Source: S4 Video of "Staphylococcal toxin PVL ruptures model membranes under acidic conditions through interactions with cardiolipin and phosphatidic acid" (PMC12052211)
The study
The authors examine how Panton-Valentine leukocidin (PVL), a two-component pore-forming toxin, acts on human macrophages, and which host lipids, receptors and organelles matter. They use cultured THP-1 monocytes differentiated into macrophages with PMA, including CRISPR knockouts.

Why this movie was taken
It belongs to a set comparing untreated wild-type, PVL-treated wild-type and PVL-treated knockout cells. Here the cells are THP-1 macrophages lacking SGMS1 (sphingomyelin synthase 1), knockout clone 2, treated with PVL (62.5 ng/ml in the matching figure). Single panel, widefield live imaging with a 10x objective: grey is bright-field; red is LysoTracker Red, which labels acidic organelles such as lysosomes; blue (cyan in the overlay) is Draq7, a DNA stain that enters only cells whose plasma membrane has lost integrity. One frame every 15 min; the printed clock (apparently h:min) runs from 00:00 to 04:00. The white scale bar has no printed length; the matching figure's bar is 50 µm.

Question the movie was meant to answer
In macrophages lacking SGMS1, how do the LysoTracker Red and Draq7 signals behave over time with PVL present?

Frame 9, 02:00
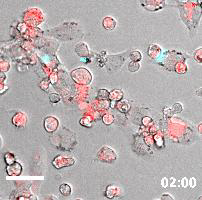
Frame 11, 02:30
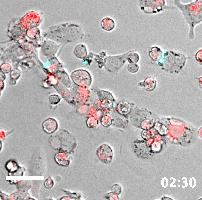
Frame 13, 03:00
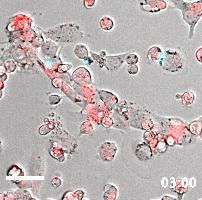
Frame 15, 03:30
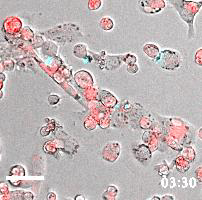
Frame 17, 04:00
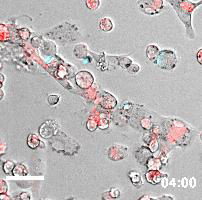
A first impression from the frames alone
One macrophage bubbles, keeps an acidic core, then becomes a frothy, LysoTracker-poor sphere that still excludes Draq7. Seen: the cell is smooth and round through 02:45. From 03:00 a bubble cluster appears beside an oval body, and a LysoTracker core persists to 03:45. At 04:00 a pale frothy sphere has almost no LysoTracker and no Draq7. Established: PVL forms ion-conducting pores, and Draq7 needs a larger membrane breach. Inference: volume control and lysosomal acidity may fail before the membrane admits Draq7, or blebs may be resorbed into a vacuolated cell. Return from ragged fragments to one sphere is unusual for apoptotic fragmentation. It may be a rare escape from SGMS1-loss protection, showing the lethal route in slow motion. The 04:00 field-wide dip and possible overlap of two cells limit confidence.

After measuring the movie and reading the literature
One toxin-exposed knockout macrophage bubbles and loses lysosome stain
One macrophage lacking SGMS1 bubbled for about 45 minutes with toxin present, and in the last frame a round frothy cell with no lysosome stain and no death dye sat in its place, which is probably an ordinary cell death filmed before its end, although the toxin's role could not be tested.

Two things could not be tested: whether the final sphere is the same cell, because nothing was filmed between 03:45 and 04:00, and whether PVL caused the event, because there is no untreated knockout movie. All that follows concerns one cell in one movie.

Seen: a round, weakly LysoTracker-stained macrophage stays smooth until 02:45, is covered in blebs at 03:00, keeps a red core to 03:45, and at 04:00 a pale frothy sphere stands within 5-6 pixels of its position. The stain loss is real. Red falls from 14.8 to 0.5 while 3 of 3 reference cells keep 76-134% and the neighbour 84%; in two earlier, equally dim frames the cell still read 13-16. Draq7 is absent, maximum 7 against 70 elsewhere, though that dye's display fades over the movie. Whether the cell swelled is undecided: a ring fit says no, the eye says slightly.

Comparisons cut both ways. In PVL-treated wild-type cells, 20 of 23 scorable objects lost LysoTracker before Draq7, median lag 30 min, as the authors report and arrow in Fig 4B. A cell with neither dye is therefore an expected stage. One blebbing cell in knockout clone 1 stayed fragmented, as did a bleb cluster already present in this movie, so only 1 of 3 became a sphere. In untreated wild-type cells a similar frothy, unstained sphere was present in 8 of 8 frames measured and never took up Draq7. Such a sphere needs no PVL, but it also need not be about to burst, which counts against my own reading.

The first reader thought a return from fragments to a sphere unusual for apoptosis. Published macrophage time-lapse shows blebbing followed by ballooning secondary necrosis, and LysoTracker fades minutes before rupture in pyroptosis. My best inference, about 55%, is ordinary apoptosis-like death moving to secondary necrosis. A toxin-driven escape from SGMS1-loss protection is about 20%: most wild-type PVL cells in the crop I followed lost LysoTracker early and became ghosts, but one wild-type cell stayed red late and looked irregular before Draq7 appeared near it. A swap of cells is about 18%.

The order 'acidity lost, then membrane opened' is thus known; for this cell the second half is not filmed. The paper shows the field in Fig 4B but does not describe this cell, and plots no steep LysoTracker fall in knockouts. What is left as new is a single example combining two known orders.

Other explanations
1) Rare PVL-driven kill that escapes SGMS1-loss protection, about 20%. For: same dye order as 20 of 23 WT + PVL objects; and at least one WT + PVL cell near (158,80) in S2 stays red late and looks irregular or budded from frame 13, with a Draq7 spot near it at frame 15 (not tracked), so a slow route exists in WT too. Against: most WT cells lose LysoTracker in frames 2-5 and become ghosts without a clear bleb-then-sphere step in the crop examined (not a full count); no toxin measurement. 2) Cell swap or a newly settled pale cell between frames 16 and 17, about 18%. For: 15-min gap, mobile neighbour, similar pale spheres in untreated culture. Against: position about 5-6 px from the blebber; no blebbed remnant elsewhere in the crop. 3) Reversible blebbing with vacuolated survival, about 5%. For: the ring fit gives the original diameter, and the untreated frothy sphere persists Draq7-negative. Against: complete LysoTracker loss. 4) Red dip, focus or display artefact, about 2%: excluded by 3 of 3 reference cells, the neighbour and frames 10-11.

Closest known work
Nearest: PMC12052211 (source, opened): LysoTracker loss before Draq7 in PVL-treated WT, same dyes and cell line; differs: reports no significant loss in knockouts and no bleb-then-sphere. PMC5216131 (opened, passages): macrophage blebbing then ballooning secondary necrosis via DFNA5/GSDME; same order of shapes; differs: etoposide or VSV, no LysoTracker in passages read. PMC6294780 (opened, passages): LysoTracker decays 6-9 min before Sytox entry in pyroptotic mouse macrophages; differs: blebs appear at rupture, not 45 min earlier. PMC12401683 (opened, passages): apoptotic macrophages finish blebbing and disassembly before secondary necrosis. PMC10053445 (abstract only): PVL, FBXO11 and C5aR1. Left as new: only that 1 SGMS1-deficient cell under PVL shows these two known orders together; 6 searches found no report of it.

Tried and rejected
Field-wide red dip as cause: rejected. Focus or exposure artefact: rejected, neighbours keep texture and red. Swelling beyond starting size: undecided, ring fit and eye disagree. PVL-specific end state: weakened by the similar sphere in untreated WT, which equally weakens 'about to lyse'. 'Sphere after fragments is unusual for apoptosis': not upheld, given published macrophage time-lapse. WT lag measure is approximate: fixed positions, 35% threshold, no correction for field dimming, 6 of 29 unscorable. 'WT never blebs': not claimed, since only one crop was followed and one late-red WT cell looks irregular.

